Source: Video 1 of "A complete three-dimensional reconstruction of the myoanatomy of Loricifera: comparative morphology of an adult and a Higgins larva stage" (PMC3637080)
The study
The authors map the muscles of Loricifera, microscopic marine animals (under 500 µm), using phalloidin staining and confocal microscopy of fixed adult Nanaloricus sp. and Higgins larvae of Armorloricus elegans collected off Roscoff, France. They discuss what the muscles may do in the living animal.

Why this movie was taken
It records the motion of an adult loriciferan, as a behavioural reference for the muscle anatomy. The paper cites it for adults of the family Nanaloricidae; the species is not stated (probably Nanaloricus sp.). Single panel, transmitted light, apparently unstained; one brownish animal on a pale background with small particles. The loriciferan body has a head (mouth cone and introvert) bearing spine-like scalids, a neck, a thorax, and an abdomen encased in a cuticular lorica; nothing is labelled in the frames. No clock or scale bar is visible in the frames supplied; frame interval, playback speed and magnification are not given.

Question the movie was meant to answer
How does an adult loriciferan move, and does its body shape or position change as it does so?

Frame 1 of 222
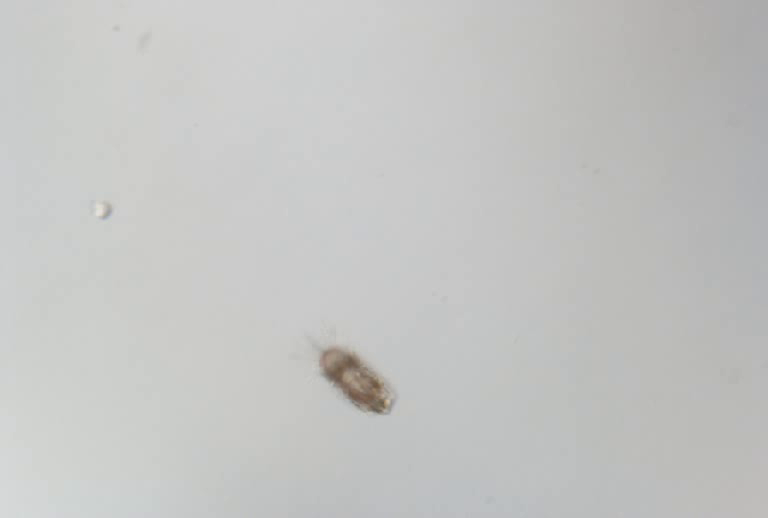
This adult loriciferan is a muscular, fluid-filled animal partly enclosed in armour. Its head, made of a mouth cone and an introvert ringed with scalids, joins through neck and thorax to an abdomen encased in the stiff plates of the lorica. In loriciferans generally, retractor muscles pull the introvert back into the lorica, and body-wall muscles probably push it out again by pressurising the body fluid. Muscles at the scalid bases can swing these cuticular spines, which serve sensory and possibly locomotory roles. Because the cuticle carries no external locomotory cilia, travel should depend on muscle moving the head and its appendages against water or substrate. The movie tests whether the living animal travels this way, and whether its trunk deforms or only the head does.

At this moment the introvert seems at least partly everted: fine scalids fan out from the rounded end, which I take to be the head, while the opposite, angular, refractile end fits the rear of the lorica. The trunk is straight and compact, with natural brown contents, perhaps gut or other internal tissue, showing through the cuticle. One frame cannot show whether the scalids are beating or the animal is advancing; nearby particles give a reference for later displacement.

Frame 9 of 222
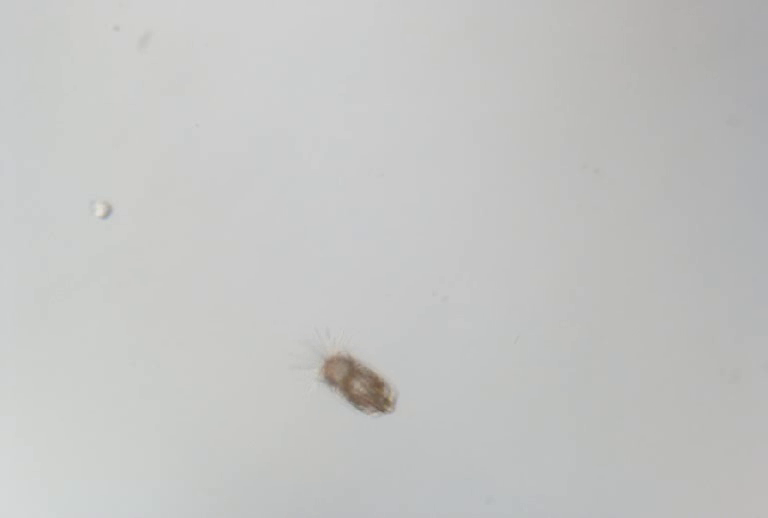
The loriciferan is moving its head end while its armoured rear stays nearly in place. The front swings slightly sideways, turning the body's long axis by about 8 degrees, and the scalids change from a few faint bristles into a wider, clearer fan. Surrounding particles hold their positions, so the animal itself is turning, with no forward travel.

Muscles inserting on the introvert and scalid bases are probably repositioning the spines, and their push on the water or substrate could pivot the body. The rear outline keeps its angular form, as a stiff lorica should. The lighter and darker internal areas also shift, which fits a slight roll about the long axis, though a focus change could contribute and could make the scalids look more spread.

The movement comes as two abrupt changes separated by a held pose. The turn is over by frame 2; then, at frame 9, the whole animal slips back by about 6% of its length as the fan shifts forward, perhaps the start of a stroke. The held frames are not identical copies, so the pause is probably real, but without a clock it gives no stroke rate.

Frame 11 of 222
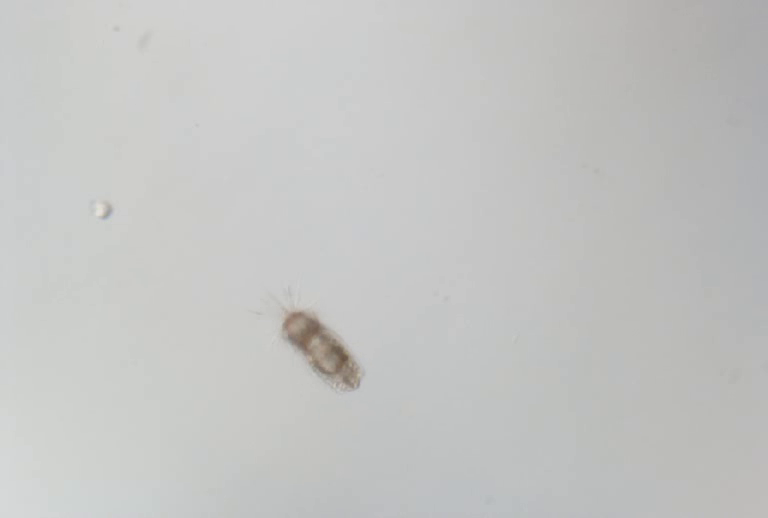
The loriciferan is now swimming or crawling head first. The whole animal, armoured rear included, advances by roughly half a body length past particles that stay put, which supports reading the scalid-bearing end as the head.

As it travels, its scalid fan closes into a narrow tuft pointing straight ahead, then opens again. Muscles at the scalid bases probably drive this cycle: folding the spines forward would lower drag, and sweeping them outward and back would push the animal along. The animal gains ground during both changes, however, so unseen strokes may fall between frames and I cannot assign thrust to one phase. The tuft's dark tip could instead include a protruded mouth cone.

The trunk also looks slightly longer, with a rounded front part set off from the lorica. Partial extension of the head and thorax would fit, but the changed internal pattern suggests that roll or tilt also contributes. The stiff lorica shows no clear bending.

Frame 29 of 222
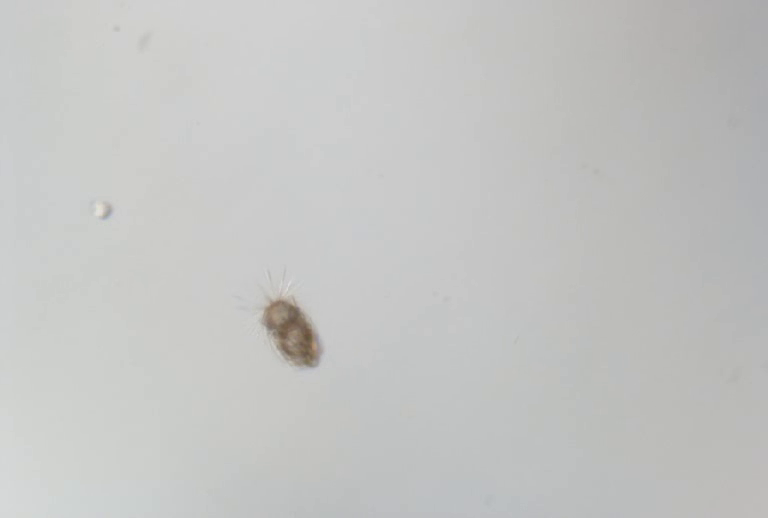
The loriciferan is turning and probably tilting its whole body, with little forward travel. Its rear swings farther than its head, turning the long axis, while its visible length falls by about a quarter. Most of this happens smoothly early on, then the pose holds almost still before a smaller further turn.

Retractor muscles drawing head and thorax into the lorica could shorten the animal. But the clear rear of the lorica shortens too, which stiff plates should not do, and the scalids stay out and spread. Tilt out of the image plane explains both better, and would also stack the internal tissues into the darker mass now seen. The earlier apparent lengthening may therefore have been mostly tilt as well.

No closing of the scalid fan is visible during the turn. An animal this small coasts very little, so small or unresolved scalid strokes, or passive settling, probably supply the force.

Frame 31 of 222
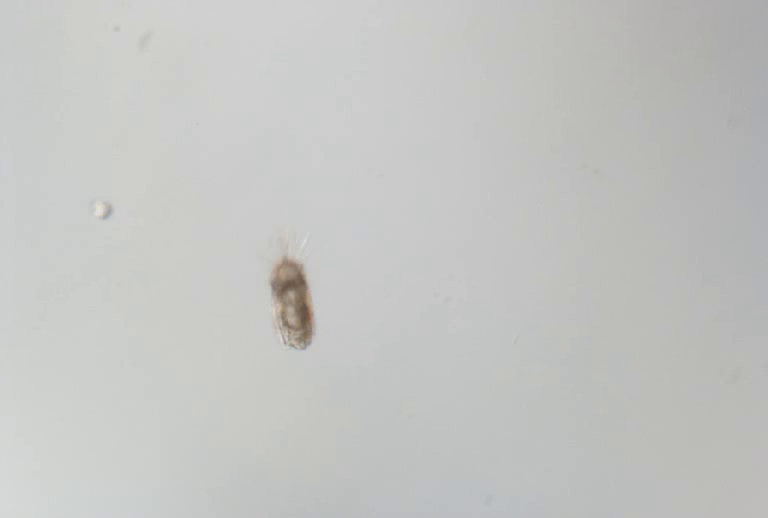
The loriciferan completes one clear cycle of its head: the scalid fan collapses and then reopens. First the rounded head disappears, leaving a dark, narrow projection ahead of a jagged front edge, and the whole animal slips backward. The head then reappears with its scalids out, and the animal surges forward past its starting point while turning.

Retractor muscles probably draw the introvert into the lorica, folding the scalids forward into a bundle; the projection could also include the mouth cone. The jagged edge fits the spikes on the lorica's front rim in nanaloricids. Sweeping spines forward should push the body back, and re-eversion, probably driven by body-fluid pressure, would sweep them outward and rearward for thrust. Backslip followed by advance now favours opening as the power phase, though intervening strokes could be unseen.

The head's emergence lengthens the animal, but the refractile rear of the lorica also looks longer again, so part of this is the earlier tilt reversing, not stretching of the armour.

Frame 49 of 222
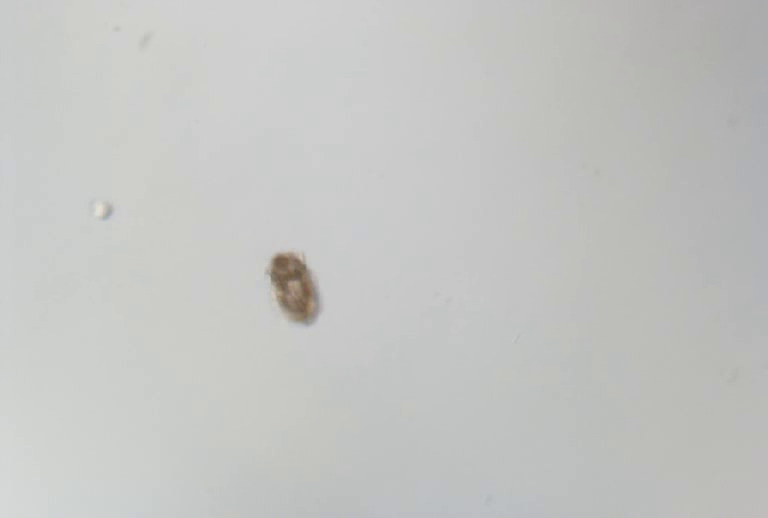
The loriciferan makes a short advance, holds its scalids spread, and then abruptly closes its fan. At first the whole body moves forward with the fan open, and then progress nearly stops. The animal's slow shortening during the hold includes the lorica's rear, so renewed tilt explains it better than contraction. A spread fan that stays still yields little travel, as expected at this size: the scalids must sweep to give thrust.

Closing takes two frame steps. At frame 48 the scalids draw forward into a narrower fan and the whole animal slips back by about 6% of its length. At frame 49 the long scalids vanish, leaving a blunt front with short points and a dark mass. Because the body is foreshortened, the dark mass could be the forward bundle of scalids seen nearly end-on, or the introvert partly withdrawn by its retractors. Deep withdrawal is less likely: in another adult filmed for the same study, it leaves a short barrel crowned by the lorica's spikes, which is not seen here.

The small backslip repeats, weakly, the recoil of the previous closure, and its size may be hidden by tilt.

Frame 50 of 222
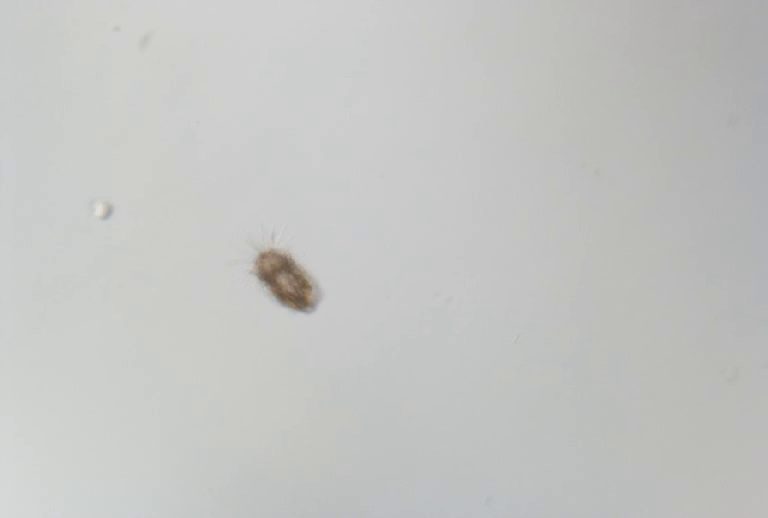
The loriciferan re-spreads its scalids in a single frame step, and as it does so it moves forward and swings its long axis by roughly 20 degrees. The rounded front is back with a wide fan of long spines, and the armoured rear also shifts forward relative to the stationary particles, so the whole animal advances by perhaps a seventh of its length. This is another opening paired with forward gain, which fits scalids sweeping outward and rearward as a power stroke. The turn suggests uneven push around the head, though nearby substrate could also deflect it.

Muscles at the scalid bases probably spread the spines, and body-fluid pressure may push the introvert out. Overall length hardly changes, however, so any withdrawal during the closure was shallow, unless tilt is hiding the lengthening. The lorica itself shows no clear bending.

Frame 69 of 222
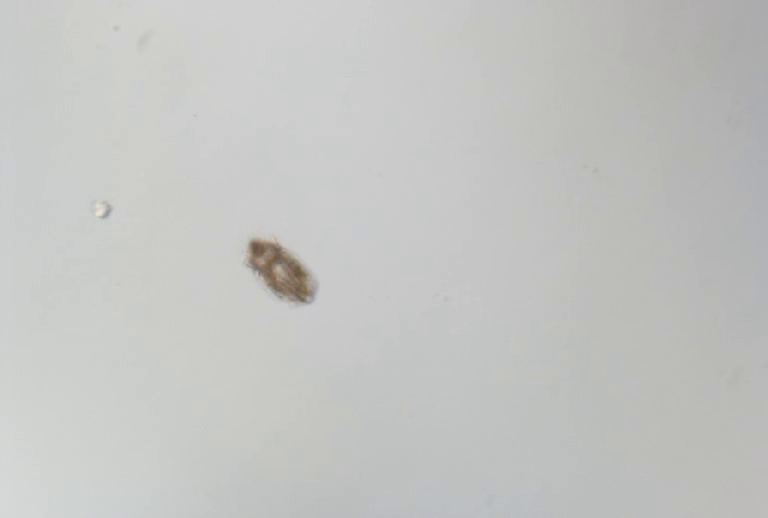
The loriciferan completes its turn, holds its scalids spread for most of this interval, pivots slowly back by about as much, and gains only about a tenth of a body length. It then abruptly closes the fan. The long hold with little travel again suggests that a static fan gives almost no thrust.

At closure the rounded front and long spines give way to a narrower front with a compact dark knob, and short bristles show along the front and flanks. The rear barely moves and the visible length is nearly unchanged, so deep head withdrawal looks unlikely unless tilt hides it. The body is still foreshortened, so the knob could be the forward bundle of scalids seen nearly end-on, with or without the mouth cone; the bristles could be swept-back scalids or lorica spikes.

Closures have now appeared near frames 10, 30, 49 and 69. That spacing hints at a rhythmic motor cycle of long holds and rapid strokes, though unknown playback timing leaves its true rate open. This closure, like the last, shows only a slight backslip as the fan starts to narrow, here about 4% of the trunk, so the size of recoil varies or is masked by tilt.

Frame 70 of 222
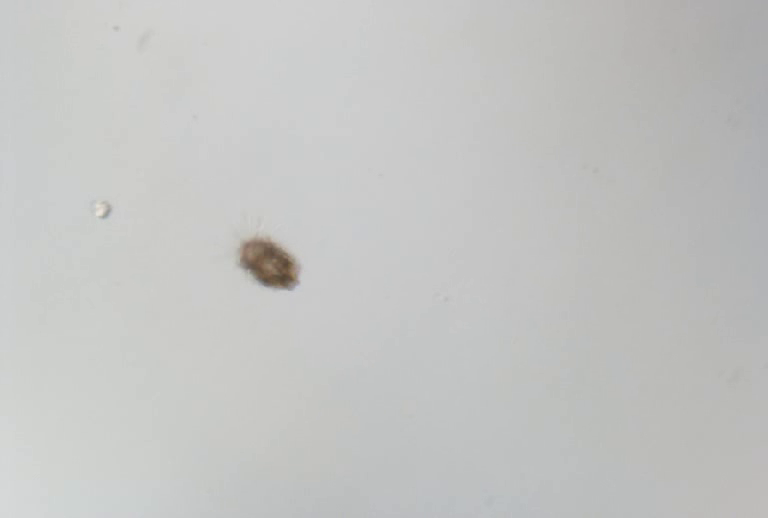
The loriciferan reopens its scalid fan in a single frame step and shifts forward as it does so. The dark knob gives way to a broad, rounded front with long, fine spines fanning ahead and to one side. The armoured rear advances by about a quarter of a body length past stationary particles, while the front gains little and swings sideways, turning the long axis by roughly 10 degrees. Another opening paired with advance strengthens the case for outward, rearward scalid sweeps as the power stroke, probably driven by muscles at the scalid bases. The uneven fan could supply the turn.

The visible length falls by about a fifth, the opposite of what simple head eversion would give. Spreading a projecting scalid bundle, or withdrawing a mouth cone, could remove some length at the front. The pale internal region also becomes smaller and darker, so tilt or roll probably contributes; real compression of the stiff lorica is not needed to explain this.

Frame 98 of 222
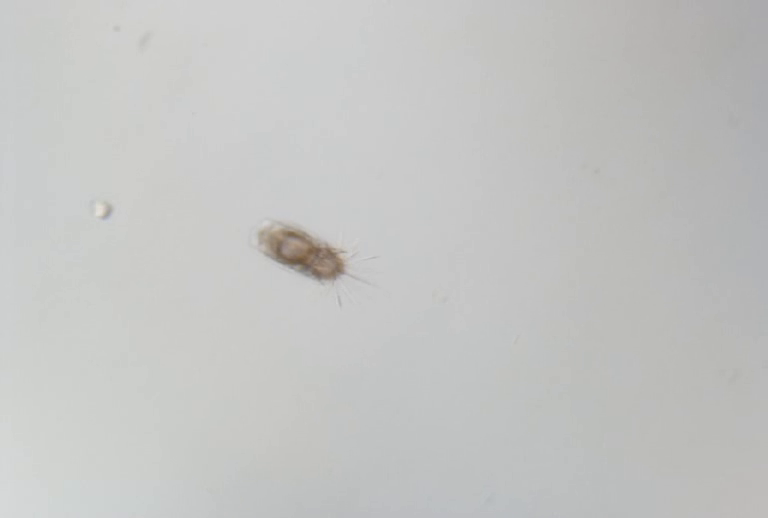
The loriciferan flips over, reverses its heading, comes to lie nearly flat, and then takes another stroke forward. With its fan spread it first holds almost still. At frame 83 the fan closes to a dark knob, and one frame later the animal is a dark, compact mass with scalids pointing to the opposite side, as expected when light crosses its length nearly end-on. Over the next four frames the body lays out flat with the fan open. Probably an uneven stroke tipped it through a steep angle; the flip itself fits within one frame step.

At frame 89 the scalids fold into a long forward bundle beyond a jagged front rim and the animal slips back by about a quarter of its length. It then surges forward in two steps, the larger one while the bundle is still closed at frame 90, the second as the fan opens at 91, gaining over half a body length before holding still. Closing with recoil is clear, but thrust can evidently begin before the long scalids visibly spread, perhaps from other scalid rows or from an unseen fast cycle.

The clear lorica now shows around an oval internal organ, perhaps gut or gonad. Visible length has nearly doubled from the end-on view, lorica included, so tilt, not armour deformation, explains most earlier length changes. Closures at 83 and 89, only 14 and then 6 frames after the ones before, break the earlier 20-frame spacing.

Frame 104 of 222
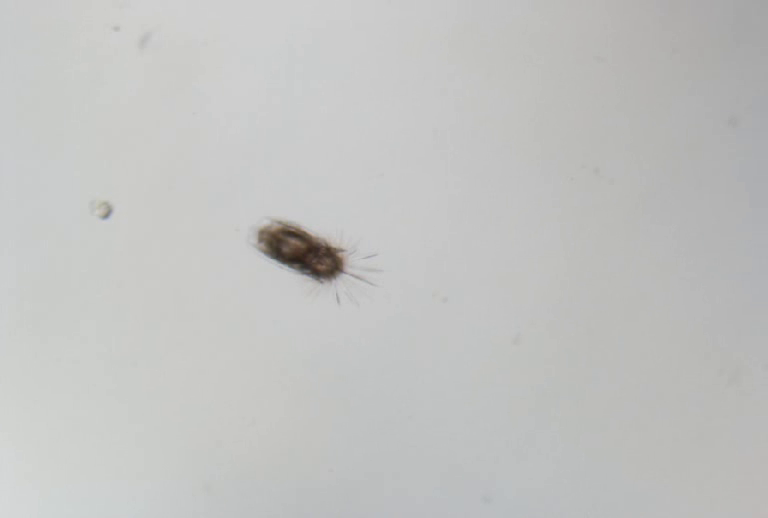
The loriciferan is resting between strokes, with its introvert still out and its scalids spread. The head, armoured rear and long axis all keep their places relative to the particles, so holding the fan open again produces no measurable travel. Muscle tone or body-fluid pressure could be keeping the head everted, or the cuticle may simply stay put once extended.

The darkening of the trunk is not a physiological change: a nearby particle gains a darker rim at the same time, so focus or illumination has shifted. That shift also makes more scalids visible, with long, stout spines ahead of the head and finer ones around its flanks, in keeping with the several scalid types known in loriciferans. They were probably there already, not newly extended. The clear lorica margin and the oval internal organ keep their outlines, giving no sign of trunk contraction.

Because focus alone can darken the body, darkness in earlier notes is weaker evidence for tilt than I implied.

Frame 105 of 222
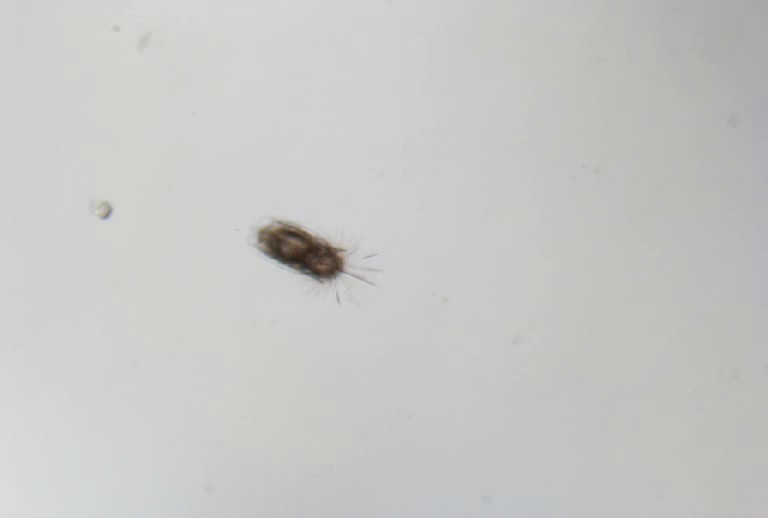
The loriciferan stays at rest with its introvert out and its scalids spread, and no movement can be seen over this single frame step. Each of the long, stout spines ahead of the head keeps its angle, as do the finer ones along the flanks, so the scalids are not visibly creeping through a slow recovery stroke. The lorica margin and the oval internal organ also keep their outlines, giving no sign of trunk contraction. The animal does not drift relative to the particles, as expected at this size, where motion stops almost as soon as pushing stops; contact with the substrate could also be holding it. One step is too short to show whether muscle is actively maintaining this posture, and it adds nothing to the proposed stroke rhythm.

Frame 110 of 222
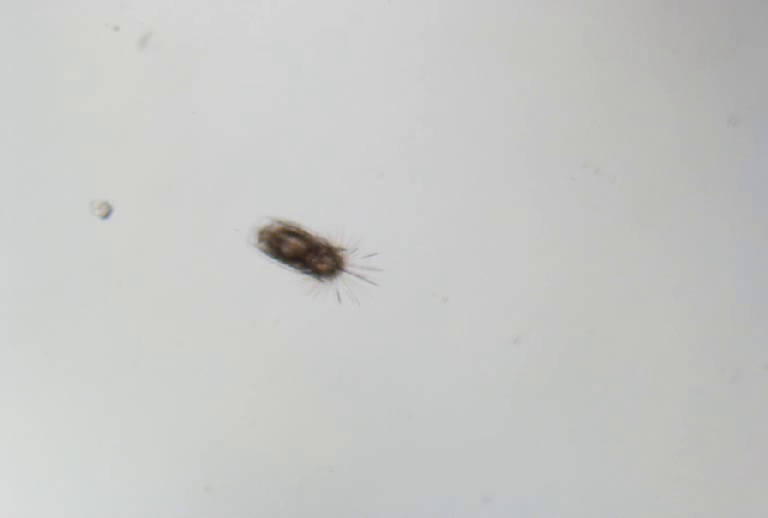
The loriciferan is still at rest, with its introvert out and its scalids spread. Over five more frame steps neither the long spines ahead of the head nor the finer ones along its flanks visibly change angle, and the armoured rear keeps its place relative to the particles. The lack of creep argues against a slow recovery stroke during the hold and fits a cycle of long pauses and fast strokes. It also means the animal neither sinks sideways nor drifts, so it may be resting on or lightly held by the substrate.

The fan has now been open for about 19 frames since the last stroke, close to the 16 to 18 frames of the earliest holds and longer than the two pauses around its flip. So this rest is in the usual range for the animal, although its stroke spacing is already uneven. The lorica and the oval organ inside it keep their outlines, so there is no sign of the trunk contracting ahead of a stroke.

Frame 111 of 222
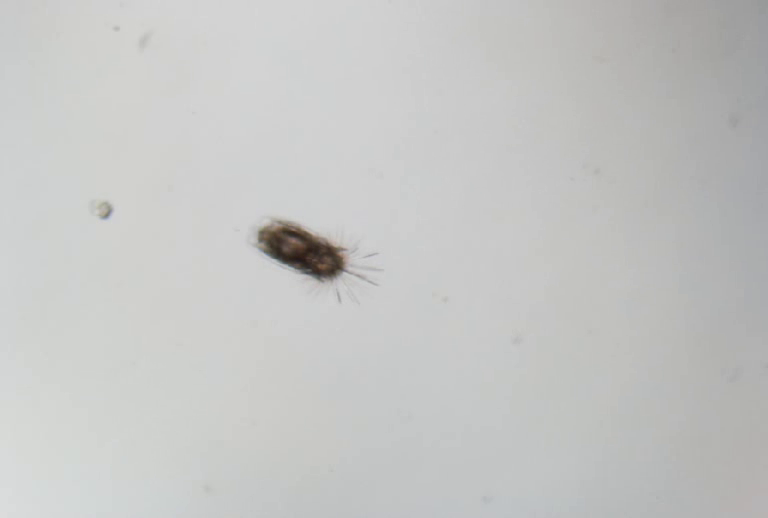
The loriciferan is still at rest, with its introvert everted and its scalids spread. Neither the long spines ahead of the head nor the finer flank spines visibly change angle over this single frame step, and the lorica and the oval organ inside it keep their outlines. The animal also holds its place relative to the particles, so no thrust or trunk contraction is detectable.

The pause, now about 20 frames, is slightly the longest so far. Its position and heading have not changed throughout, so no hidden stroke is likely to have interrupted it.

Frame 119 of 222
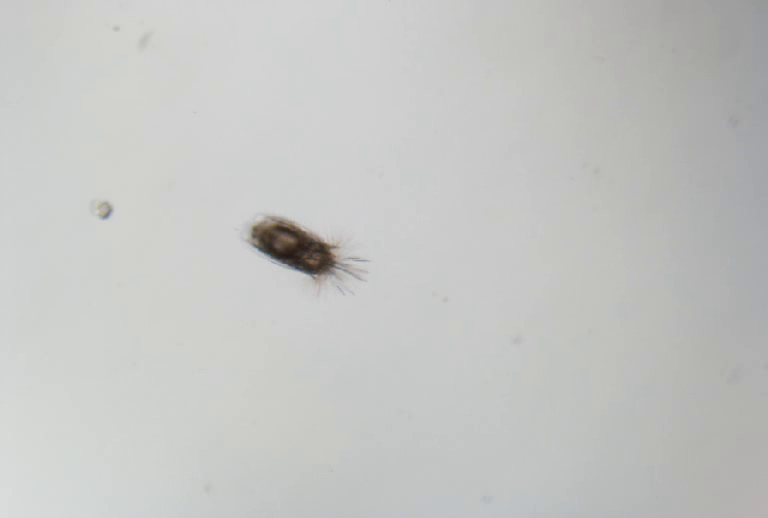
The loriciferan ends its long rest with a small, abrupt movement: its scalid fan narrows and the whole animal slips backward. The spines stay fixed through frame 118. One step later the long scalids, including those that had pointed sideways, sit in a tighter, more forward bunch, and the armoured rear has moved back by nearly a tenth of a body length past stationary particles.

Muscles at the scalid bases are probably swinging the spines forward, which should push the body back; slight introvert retraction may help, since the scalid tips draw back farther than the rear does. This looks like a partial closure with recoil, supporting closing as the recovery stroke, although a very fast unseen cycle could also leave this pose. The internal pattern changes slightly, so some roll is possible, but the lorica keeps its outline.

The movement comes about 30 frames after the last closure, the longest gap so far, so stroke spacing has ranged from about 6 to 30 frames.

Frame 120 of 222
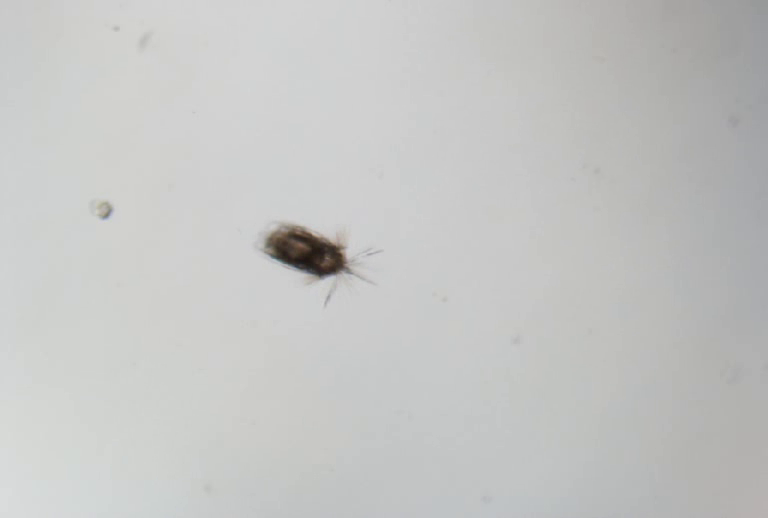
The loriciferan follows its partial closure at once with an opening stroke, and the whole animal moves forward. In one frame step the bunched long scalids splay apart: some swing to one side, a stout group swings far out to the other and slightly rearward, and finer flank spines there now slant back along the lorica. The armoured rear advances by roughly a sixth of a body length past stationary particles, about twice the backslip just before.

This repeats in miniature the recoil-then-thrust pair seen at frames 30 and 31, and shows the spread of the spines more clearly. Muscles at the scalid bases probably drive the sweep. At this size, simply reversing the same path would nearly cancel out, so any net gain probably requires the spines to fold closer together on recovery than on the power stroke, unless they push off the substrate.

The long axis barely turns, and the lorica and its oval organ keep their shape, so the head appendages, not trunk bending, appear to do the work.

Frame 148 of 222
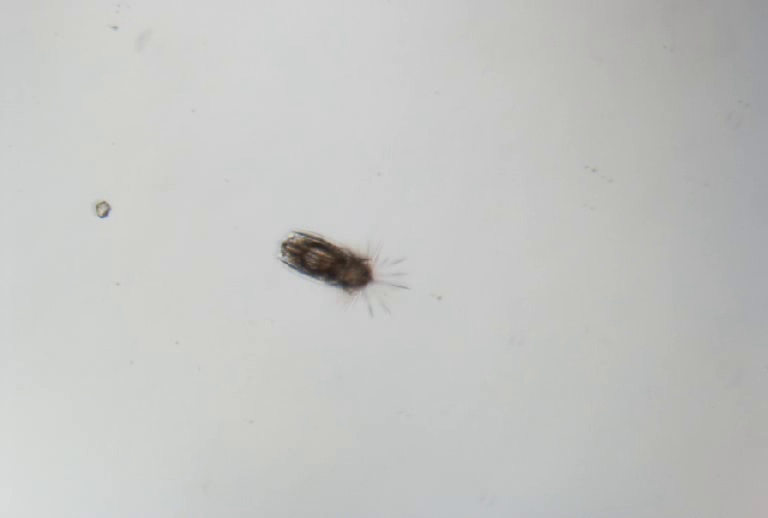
The loriciferan lets its scalids settle, rests, makes one small stroke that goes nowhere, and then takes a full stroke forward. Over frames 121 to 123 the far-swung spines return to an even fan and the rear slips back slightly while the front holds, as if the scalids had swept beyond their resting angle and relaxed. At frames 136 and 137 the fan bunches a little and splays out again as it did at frame 120, but the body only pivots a few degrees and returns.

A full cycle follows. At frame 145 the scalids narrow to a brush and the animal slips back by over a quarter of its length. At 146 they form a tight forward bundle, yet the rear is already moving forward; at 147 the fan is open and the animal has surged by over half a trunk length from its rearmost point, a net gain of about a quarter. Recoil belongs to the start of closing, but thrust again begins before the long scalids spread, so some other scalid rows may push first, or a faster cycle is missed.

Lengthwise streaks now replace the clear oval organ, suggesting roll, not trunk contraction; the sharper internal detail is largely a focus change. Counting the small stroke, the intervals were about 17 and 9 frames.

